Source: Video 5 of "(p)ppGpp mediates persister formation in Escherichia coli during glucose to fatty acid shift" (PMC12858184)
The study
The authors move Escherichia coli growing on glucose to a different carbon source (oleic acid, a fatty acid, or pyruvate, succinate, malate or fumarate) together with an antibiotic, and study how the change of nutrient affects antibiotic survival.

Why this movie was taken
It is one of five time-lapse movies, one per new carbon source, used to watch cell shape during ampicillin treatment. Cells (K-12 strain NCM3722, the study's wild type; the strain is not stated for this movie) were grown in M9 glucose, washed, resuspended in M9 with the new carbon source and ampicillin, and placed on a 1% M9 agarose pad with the same carbon source and ampicillin, under a coverslip at 37 °C. Here the carbon source is oleic acid. Single panel, phase contrast, 100× oil objective; the cells are the dark rods and there is no fluorescent marker. The movie is described as 24 h long; images were taken every 5 min (299 frames). No clock or scale bar is seen in the first and last frames.

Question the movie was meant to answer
What happens to the shape, integrity and number of the cells during ampicillin treatment after the shift from glucose to oleic acid?

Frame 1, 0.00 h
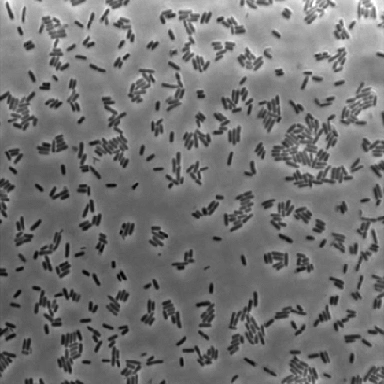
Each *E. coli* rod is held in shape by a peptidoglycan wall that resists turgor, and growth requires cutting that mesh and cross-linking new strands into it. Ampicillin blocks the penicillin-binding proteins that make the cross-links. In growing *E. coli*, continued wall cutting without proper repair typically leads to bulging and lysis, and killing is faster the faster the cells grow. The nutrient shift works on the other side of this balance. Cells from glucose must import oleic acid, activate it to acyl-CoA, which relieves FadR repression of the β-oxidation genes, and then run the glyoxylate shunt and gluconeogenesis to make sugar precursors, including those for the wall. Until that machinery is built, growth probably stalls, which could spare cells from the drug. The movie tests whether they stay intact, and for how long.

At the start, nearly all cells are short, straight, phase-dark rods, so their envelopes still hold dense cytoplasm; I see no clear bulges, filaments or widespread pale ghosts. Cells lie singly or in side-by-side rafts, probably formed during washing and settling rather than by growth on the pad. Paler rods within rafts may reflect phase-contrast shading by neighbours, not lost contents. Intact shape alone cannot show whether a cell is growing, dormant or viable.

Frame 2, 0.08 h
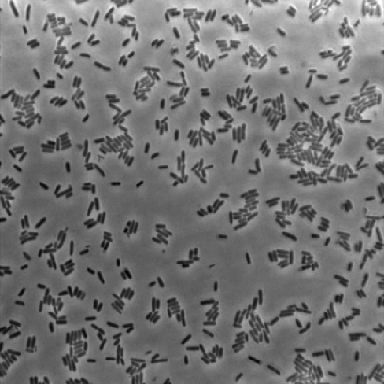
The cells keep their shape and contents through these first five minutes: the same rods can be followed across the interval, all still straight and phase-dark, with no bulge, lysis or new division that I can make out. The whole field shifts together, which is drift, while a few loosely attached cells pivot or slide relative to their neighbours, such as a staggered pair that comes into line. That is probably passive settling on the pad rather than growth pushing them.

This is too early to count as protection. NCM3722 on glucose doubles in roughly 40 to 45 minutes, so even a cell still growing at that rate would lengthen by only about 8% here, close to what these images can resolve. Wall damage from a β-lactam also usually needs tens of minutes of continued growth before the envelope fails. Intact cells now fit both stalled growth after the shift and damage that has not yet become visible.

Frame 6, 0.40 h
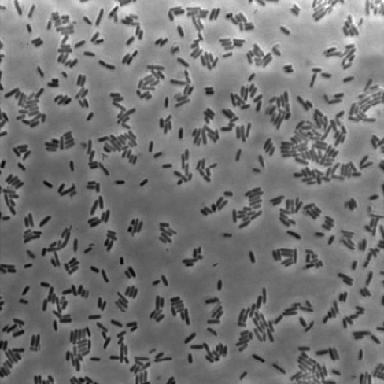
The cells appear to have stopped growing while keeping their envelopes intact. Over these 19 minutes, rods doubling at the glucose rate would lengthen by about a third, enough to see, yet isolated cells and side-by-side rafts stay about the same length. I see no convincing division, and the large cluster does not expand. Ampicillin alone is an unlikely cause, because in other work β-lactam-treated *E. coli* generally keeps adding mass and elongates or bulges before it lyses. A stall caused by the carbon shift fits better: the cells have lost glucose and probably cannot yet draw enough energy and wall precursors from oleic acid. With little wall being built or cut, blocked cross-linking would do little damage.

A few cells shift passively, such as the end rod of a small raft tilting away. Beside the large cluster an L-shaped pair separates, and its short member loses over 40% of its contrast while a lone rod nearby loses about a quarter; most rods lose far less. They may be lifting or tilting, or losing contents. There are no bulges, but this is still early for lysis, and intact shape does not prove viability.

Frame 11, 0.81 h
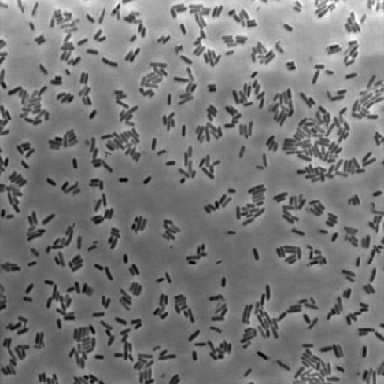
The cells remain stalled and intact, which strengthens the case that the carbon shift, rather than slow-acting drug damage, sets their state. About 49 minutes have now passed, longer than one doubling on glucose, so growing cells would have roughly doubled in length or divided. Instead, the same single rods and rafts can be followed at about the same length and number, and the large cluster shows only small shifts between neighbours. I see no clear bulge, filament or new ghost.

A stringent response could add to the lack of precursors: in other work, carbon downshift raises ppGpp, which curbs ribosome, phospholipid and peptidoglycan synthesis and makes *E. coli* tolerant to β-lactams. Ampicillin does its harm largely through active wall synthesis, including a futile cycle of making and degrading uncross-linked strands, so it would have little to act on here. Whether ppGpp is high in these cells is a guess, and washing stress could also contribute to the arrest. Intact shape still does not show that they can regrow.

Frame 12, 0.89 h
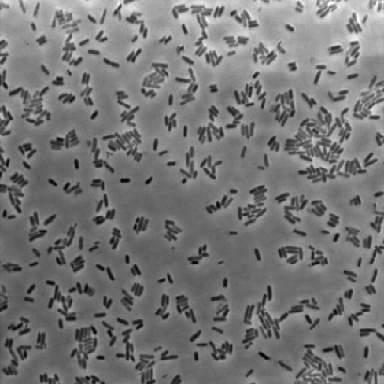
The cells remain arrested and intact, with the same rods and rafts recognisable and no clear bulge, ghost, lost cell or division. Five minutes is too short to reveal slow elongation, so this interval mainly tests for sudden failure. Once a weakened wall gives way, *E. coli* can lose its contents within seconds to minutes and turn pale, and I see no rod doing so, even in the large cluster. The slight common displacement of the cells is drift, not expansion by growth.

At about 53 minutes, growing *E. coli* under a lytic ampicillin dose would often have begun to bulge or lyse, so the continued absence of failure is becoming informative. It still fits low wall synthesis after the carbon shift. The arrest may only postpone killing, though: if cells adapt to oleic acid while ampicillin remains active, renewed wall growth could expose them to it.

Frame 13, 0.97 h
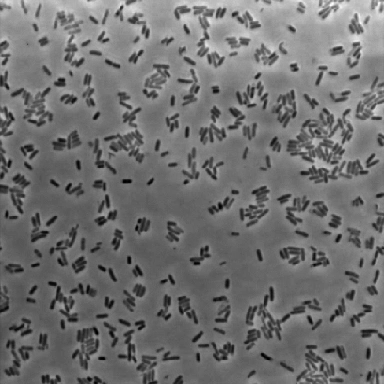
The population is still arrested and intact at about 58 minutes. The same rods and rafts persist with no resolvable change in length, and I see no division, bulge or loss of contents. This adds little beyond extending the survival of intact envelopes. It remains consistent with low wall synthesis after the carbon shift, leaving ampicillin little to disrupt.

Within the large cluster, a gap between neighbouring rods looks slightly wider, but the cluster's outline hardly changes. Rods there are probably sliding or tilting on the pad, since growth would push the edge outward and a lysed cell would usually leave a pale remnant. One hooked cell beside a small cluster was already bent in the first frames of the movie, so its curve probably predates the drug's effect on the pad; small changes in how hooked it looks fit a shift in tilt or focus better than a wall failing now. It is a single cell and does not represent the population.

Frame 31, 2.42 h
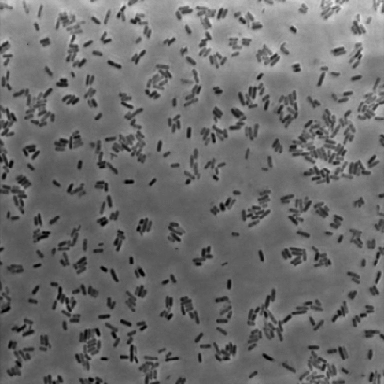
The population stays arrested and rod-shaped through nearly two and a half hours of ampicillin, but it is no longer unchanged. This is more than three doubling times on glucose, enough for roughly eightfold growth; instead isolated rods have become slightly shorter since the first hour, by about 5% at the median, and their contrast has dropped by about 14%. I see no bulge, filament or wave of lysis, and the large cluster does not spread. Starving cells probably burn reserves and lose some turgor, so this looks like slow shrinkage rather than growth, with little wall being made for ampicillin to disrupt.

A few cells fade much faster than the rest. A rod beside the oval ring of cells loses over a third of its contrast within about ten minutes at 1.85 to 1.93 h and stays pale, without bulging first; a failing envelope is likely, though tilting is possible. In one small raft, several rods turn paler and blurrier by about 1.5 h, and may have lifted. Rafts loosen as neighbours shorten, slide and tilt, and some rods become shorter and darker, probably upright. The hooked cell remains curved without bursting. Whether these cells could regrow remains unknown.

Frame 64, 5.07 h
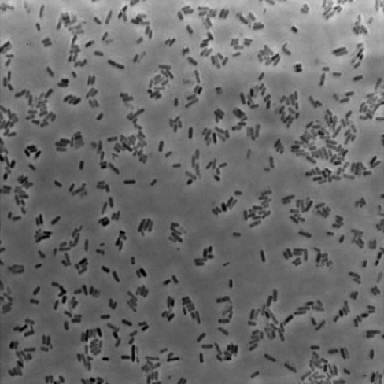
The population is still arrested and mostly intact after five hours in ampicillin, and it is slowly shrinking. Isolated rods are now about 10% shorter than at one hour and their contrast is about a fifth lower, while their width has not measurably changed; none has lengthened. The large cluster does not expand, and I see no division, filament or burst of lysis. In other work, cells moved to oleic acid lag for hours before they regrow, and their ampicillin tolerance lasts about as long as the lag (PMC8963472). A similar lag would keep wall synthesis low here.

Against this slow change, single cells fail suddenly. A rod in a lower-left chain loses more than half its contrast between 2.82 and 2.90 h, members of two pairs near the top do so around 3.0 and 3.6 h, and a curved rod above the central-left cluster drops to a faint trace between 4.83 and 4.91 h while its neighbours stay dark. None bulges first. A loss this quick and lasting fits sudden leakage through a failed envelope better than slow loss of dry mass, although lifting away could mimic it in any one cell. Small rafts loosen as their rods shorten and tilt. Viability remains untested.

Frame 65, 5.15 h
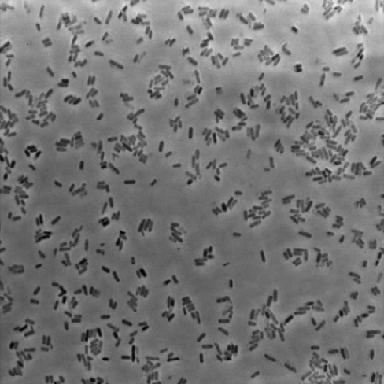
The population remains arrested and mostly intact: the same rods, rafts and large cluster persist with no visible elongation, division or bulge. Five minutes is too short to reveal slow growth on oleic acid, but it does catch one cell failing. An isolated rod toward the upper left, possibly two cells end to end, loses about a sixth of its contrast in this interval, after a smaller drop just before it. It keeps its length and outline. The whole field is brighter in this frame, which would not lower this one cell's contrast, and its neighbours do not fade with it, so early loss of cytoplasmic density is likelier than a focus change.

The already faded rods stay faint without vanishing or swelling. A rod outline can outlast the loss of contents because the peptidoglycan sacculus holds its shape on its own, so these cells may be leaky. For the dark majority, low wall synthesis remains the likeliest reason ampicillin does so little visible damage.

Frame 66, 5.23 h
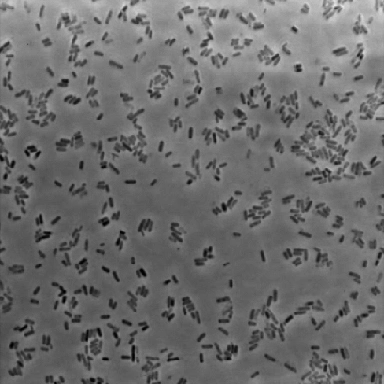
The population barely changes over these five minutes. The same rods, rafts and large cluster persist at the same lengths and positions, with no division or bulge. The one rod that had begun to pale, toward the upper left and possibly two cells end to end, loses about another tenth of its contrast and keeps its outline, while cells that were already faint do not darken again. Its loss is therefore lasting but spread over several frames, which fits contents leaking through a breach in an otherwise standing wall better than an explosive burst.

Dark rods that stay dense must still be holding most of their cytoplasmic protein behind a closed envelope. That does not require growth. An arrested cell needs only a small energy supply for maintenance, perhaps from internal reserves or a trickle of oleic acid oxidation, though neither is measured here and a recently dead cell can also stay dark. The arrest with low wall synthesis inferred earlier still fits.

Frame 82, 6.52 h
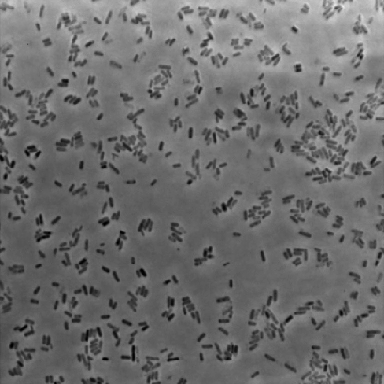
A small minority of cells lose their contents one at a time, some of them abruptly, while most of the population stays arrested and dense. At the top edge, a dark cell in a small pair turns faint between 5.88 and 5.96 h; a tilted cell in a small group near the centre does so between 5.80 and 5.88 h; and part of a curved chain at lower left drops to a trace between 6.28 and 6.36 h. A lone rod below the mid-left clusters pales more slowly over the first half hour or so. Neighbours stay sharp and dark and the faded cells do not recover, so leakage through a failed envelope is likelier than focus drift.

I see no bulge or elongation beforehand. These cells may be among the few still remodelling wall under ampicillin, or may be failing from starvation or another drug effect; phase contrast cannot tell. In liquid culture, cells given the same shift had built up enough of the fatty-acid enzyme FadD by about 5 to 7 h (PMC11575164), yet here isolated rods are slightly shorter than at 5 h and none divides. Any such adaptation has not restarted growth, consistent with continued low wall synthesis.

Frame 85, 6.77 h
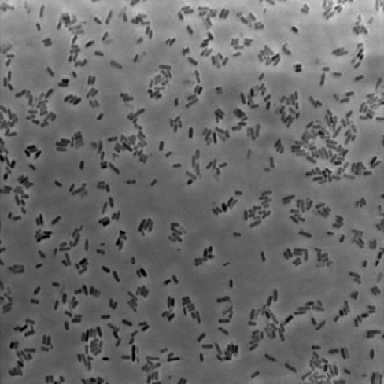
The population stays arrested over these 15 minutes, and I see no convincing further loss of contents. The same dark rods, rafts and large cluster persist without division, bulging or elongation, and the small movements are mostly shared drift. Cells that had already faded, such as the pale part of the curved chain, keep faint rod outlines and do not darken again. That fits lost contents within a surviving wall somewhat better than a passing focus change, but does not settle it.

Failure therefore looks sporadic: the recent fading has not started a wave of lysis or spread to neighbours. This suggests that vulnerability varies from cell to cell, perhaps with residual wall remodelling or energy reserves, neither of which is visible here. Growth on oleic acid with a doubling time of several hours would add only a few percent in length over this interval, so a very slow restart cannot be excluded.

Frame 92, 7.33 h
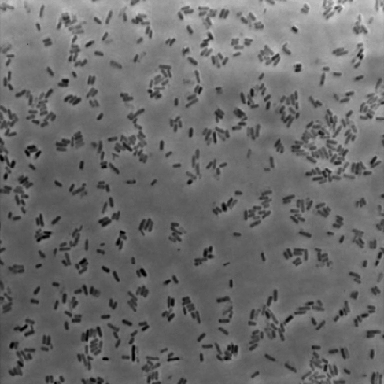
The population remains arrested and mostly intact through these 34 minutes. The same rods and rafts keep their lengths, and the large cluster neither spreads nor loses members. I see no division, bulging or convincing new loss of contents; faint cells, including a lone rod left of the large cluster, stay faint without darkening again. A dark, foreshortened rod in a small raft at centre-left now seems to lie flatter, which is passive settling rather than elongation.

Growth on oleic acid doubling every four hours would add only about 10% here, but sustained from the start it would have more than tripled cell mass by now. The lack of any such increase rules out steady growth at that rate, though not a very recent restart. Ampicillin is probably still largely active, since it usually decays slowly in buffered medium and wild-type *E. coli* makes little AmpC β-lactamase. Continued integrity therefore still fits low wall synthesis better than drug loss.

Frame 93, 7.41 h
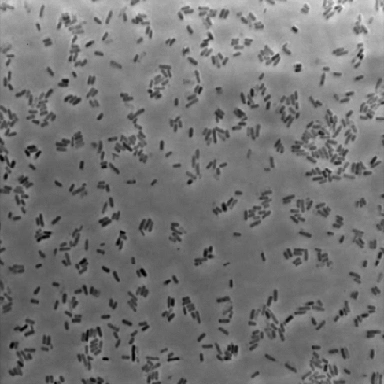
The population does not visibly change in size or density over these five minutes. The same rods, rafts and large cluster persist at the same lengths, with no division, bulge or newly emptied cell, and the faint lone rod left of the large cluster neither darkens nor disappears. Inside the large cluster, one rod swings out of line with the parallel neighbour beside it while the cluster's edge stays put, so it probably pivots passively into the space opened as its neighbours shortened. The slight overall brightening affects background and cells together, so it is not a loss of cell density.

The interval is too short to reveal slow growth, but it extends the run without a convincing new failure to nearly 40 minutes, among several hundred cells. Visible loss of contents is therefore probably no faster than a percent or two of cells per hour, whereas growing *E. coli* under a lytic ampicillin dose often mostly lyse within an hour or two. Such a low rate still fits an arrested majority making little wall. It counts only cells that visibly empty, so cells that died while staying dark would be missed.

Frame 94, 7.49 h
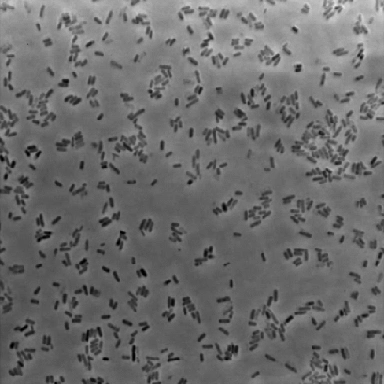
The population does not visibly change over these five minutes. The same rods, side-by-side rafts and large cluster keep their lengths and arrangement, with no division, bulge or newly emptied cell. Cells that were already pale, including the blurred members of the lower-left rafts, neither fade further nor regain density.

The dark rods also keep their straight sides and width, so the existing peptidoglycan is still holding its shape. Ampicillin blocks new cross-links but does not cut old ones. A finished wall can therefore outlast the drug as long as the cell's own hydrolases open little of it, and in growing cells that cutting is largely tied to elongation and division. Low hydrolase activity alongside low synthesis is probably part of the protection here, though neither is measured. The interval is too short to reveal a slow restart on oleic acid, and it says nothing about viability.

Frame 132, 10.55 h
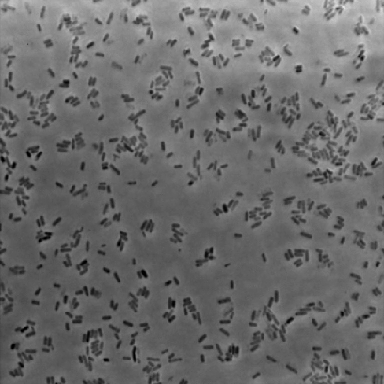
The population remains arrested and mostly intact at about 10.5 hours, while a few more cells lose density one by one. Growth doubling every four hours would have added about 70% in length over this interval, yet isolated rods shorten by a further 4% or so, to about 18% below their length at one hour, the large cluster does not spread, and I see no division or bulge. The stall is therefore long, and the cells are shrinking rather than adding mass. They may lack the energy to rebuild gluconeogenic flux, or this oleic acid supply may not support growth on the pad; some dark cells may also be dead.

In a small group at mid-left, a dark rod loses about half its contrast between about 7.8 and 8.2 h and stays pale, its outline intact and its neighbours dark. In a raft near the centre, a dark rod turns grey and then pale by about 8.1 h. Lasting, local paling over tens of minutes without swelling fits leakage through a failing envelope better than explosive wall rupture, though tilting or lifting could mimic it. It is faster than the gradual paling that nearly all rods share, so the two probably have different causes.

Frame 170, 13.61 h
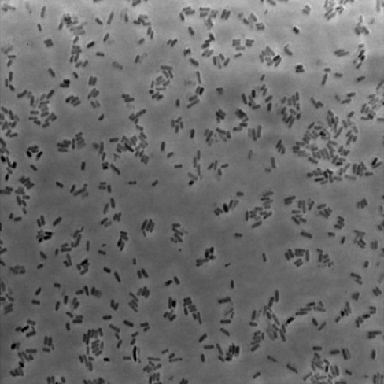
The population stays arrested and mostly intact to about 13.6 hours, and the shortening of the cells has now nearly stopped. Growth doubling every four hours would have lengthened rods by about 70% over these three hours, yet isolated rods hold the length they had at 10.5 h, and the large cluster keeps its outline and members. I see no division or bulge. One cell clearly fails: at the right edge of the field, a dark rod loses half its contrast between 12.72 and 12.80 h and stays pale, while the cell beside it stays dark. A sudden breach in its envelope is likely, though lifting could mimic it.

In a compact dark pair above the large cluster, one member gradually projects beyond its partner from about 12.5 h. It is probably tipping from upright to flat, since elongation would be expected in other cells too.

Ampicillin does not itself stop *E. coli* adding mass, so this long stall points to carbon or energy supply. Oleic acid is poorly soluble, and β-oxidation depends on respiration, so weak fatty-acid delivery or low oxygen under the coverslip could prolong it. Neither is measured, and some dark cells may be dead.

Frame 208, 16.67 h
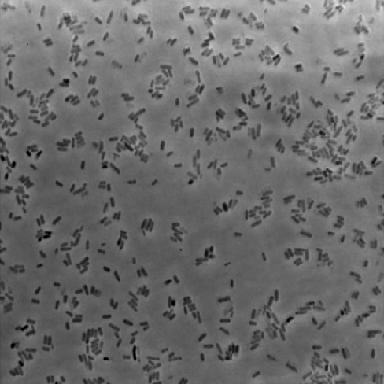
The population remains arrested and mostly intact to about 16.7 hours, with one or two more cells losing density. Rods keep the shortened length they reached by about 10 h and their straight sides, the large cluster neither spreads nor loses members, and I see no division, filament or bulge. In a short chain toward the upper right, a dark rod loses about a third of its contrast within roughly ten minutes near 15.8 h and stays pale, while the very dark cell next to it does not change. Toward the upper left, another dark rod pales late in the interval. Leakage could explain both; settling from a tilt is the alternative. Other changes are passive: a few foreshortened rods, including some in the small ring of dark cells at mid-left, settle flatter.

The cells also have not divided without growing. In carbon-starved *E. coli* studied elsewhere, 38% of cells completed a division in the first ten hours after growth stopped (PMC13639054). Here ampicillin could block septal wall synthesis, or an abrupt energy shortage could stop division earlier; the movie cannot separate these. Some drug has probably decayed by now, yet no cell visibly resumes growth, so carbon or energy supply still looks limiting, although some dark cells may already be dead.

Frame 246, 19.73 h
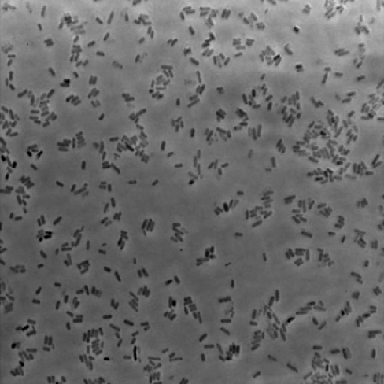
The population remains arrested and mostly intact to nearly 20 hours, with only an isolated possible loss of contents. In a short chain of cells toward the upper right, one dark rod turns paler by 17.15 h and stays pale, while nearby cells keep their density. The paling happens within half an hour and does not reverse, which fits a failing envelope, though a tilted rod settling flat could look similar. A compact dark pair beside the large cluster opens into a V late in the interval, probably by tipping flat. The other rods keep their lengths, and I see no division, bulge or spreading of the cluster.

One apparent failure among several hundred cells in three hours is no faster than the sporadic losses seen earlier. Long arrest is therefore not visibly ending in mass lysis, by ampicillin or by starvation. The few vulnerable cells may largely have failed already, but that is a guess. How many dark rods could still regrow remains unknown.

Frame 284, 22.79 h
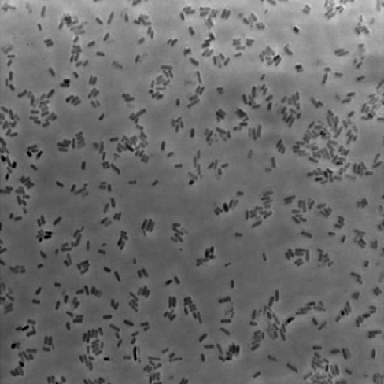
The population remains arrested and mostly intact to nearly 23 hours, with no wave of lysis. The same rods, rafts and large cluster persist, and I see no elongation, division, filament or bulge, so the visible cell number stays essentially constant. In a small group below the centre, a compact dark cell comes to lie as a rod beside its neighbour, which is probably tipping flat. One arm of the V-shaped pair beside the large cluster looks paler; slow leakage or further flattening could explain that.

Across the whole population, this looks like tolerance through non-growth: ampicillin acts on wall construction, and these cells show no sign of building much wall. That differs from resistance, in which cells would grow despite the drug, and from a rare persister fraction surviving among lysed siblings. Tolerance proper, however, requires cells that can regrow. Without drug removal and fresh carbon, the movie shows only preserved envelopes, and dead cells that stay dark would look the same.

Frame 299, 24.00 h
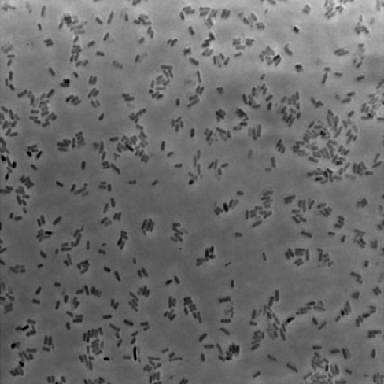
The population ends the 24 hours arrested and mostly intact. In this last hour rods, rafts and the large cluster keep their lengths and arrangement, with no division, filament, bulge or wave of lysis. The one clear change is in a small group at mid-left: between about 23.6 and 23.84 h, two very dark neighbours, one a foreshortened cell and the other a rod, become grey while the rod above them stays dark. They changed together, so they probably settled onto the pad together. Two simultaneous leaks are less likely but cannot be excluded.

For the movie's question, rod shape and visible cell number are preserved, but size and density are not. Isolated rods end about 20% shorter than at one hour, with none longer, and typical contrast is down by nearly a third; at least one cell in twenty has lost more than half of its contrast. The best explanation remains that the shift from glucose to oleic acid stopped growth and wall building, leaving ampicillin little to corrupt. In liquid culture, 56% of NCM3722 cells survived 24 h of this treatment, whereas glycerol-grown cells stayed structurally intact although nearly all had died (PMC11575164). Many cells here may therefore be tolerant, but their intact outlines cannot show which.

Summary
*E. coli* keeps its shape with a peptidoglycan wall. Ampicillin blocks wall cross-linking, so it harms mainly cells that are building wall. Moving from glucose to oleic acid requires fatty-acid import, β-oxidation, the glyoxylate shunt and gluconeogenesis before wall precursors flow again. By 0.4 to 0.97 h the cells had visibly stopped growing, when glucose-grown cells would have doubled. From then to 24 h I saw no division, filament, bulge or wave of lysis, and the large cluster never spread.

The cells did not stay unchanged. Isolated rods shortened by about 10% between 1 and 5 h, 18% by 10.5 h and 20% by 24 h; none lengthened, and width hardly changed. Typical contrast fell by nearly a third. On top of this shared, slowing decline, scattered cells paled one at a time, several within a single five-minute interval, and kept a faint rod outline; sudden leakage is likely, though tilt or lifting could mimic it. Low wall synthesis probably explains the missing lysis.

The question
The movie answers most of the question clearly. Cells stay rod-shaped, with no drug-induced filaments or bulges, but become shorter and paler. Integrity is largely preserved: at least one cell in twenty lost more than half of its contrast by the end. Visible cell number stays nearly constant because cells neither divide nor burst. The frames at 0.00 and 0.97 h show the early arrest, 4.83 to 6.52 h the sudden single-cell losses, and 10.55 and 24.00 h the persistence. The study's companion movies are a useful contrast: after shifts from glucose to pyruvate, succinate, malate or fumarate with ampicillin, most cells bulge or collapse into ghosts within six hours, and on succinate they lengthen first. Oleic acid is therefore the exception. The movie does not show viability. In liquid culture 56% of cells survived this shift for 24 h, while cells shifted from glycerol died yet stayed structurally intact (PMC11575164), so intact shape only partly supports "tolerance".

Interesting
1. Nearly all isolated rods shorten and pale, mostly in the first ten hours, and gaps open inside clusters whose outlines barely change. Water loss alone should make cells denser, so they may be consuming dry mass as well as losing turgor; a drop in focus is less likely because rod width does not broaden. Confidence that they shorten is high, in the cause low. A membrane dye, quantitative phase imaging and a no-ampicillin control would test it.

2. Single cells pale suddenly without bulging while neighbours stay dark. This could be envelope failure from starvation, from residual wall remodelling under the drug, or from oxidative damage, which other work blames for ampicillin killing after shifts from gluconeogenic carbon to oleic acid (PMC11575164). Confidence in leakage is moderate, in the cause low. Propidium iodide with cytoplasmic GFP, a fluorescent D-amino acid and a ROS dye, with and without ampicillin, would separate these.

3. No cell visibly restarts in 24 h, although in liquid the fatty-acid enzyme FadD builds up within about 5 to 7 h of this shift (PMC11575164). Oleic acid delivery or oxygen under the coverslip may be limiting, or the cells may lack energy for the switch or be dead. The lack of growth is nearly certain; its cause is a guess. Drug-free oleic acid pads, a *fadD* or *fadE* reporter, pre-adapted cells, and drug removal with fresh glucose would test these.

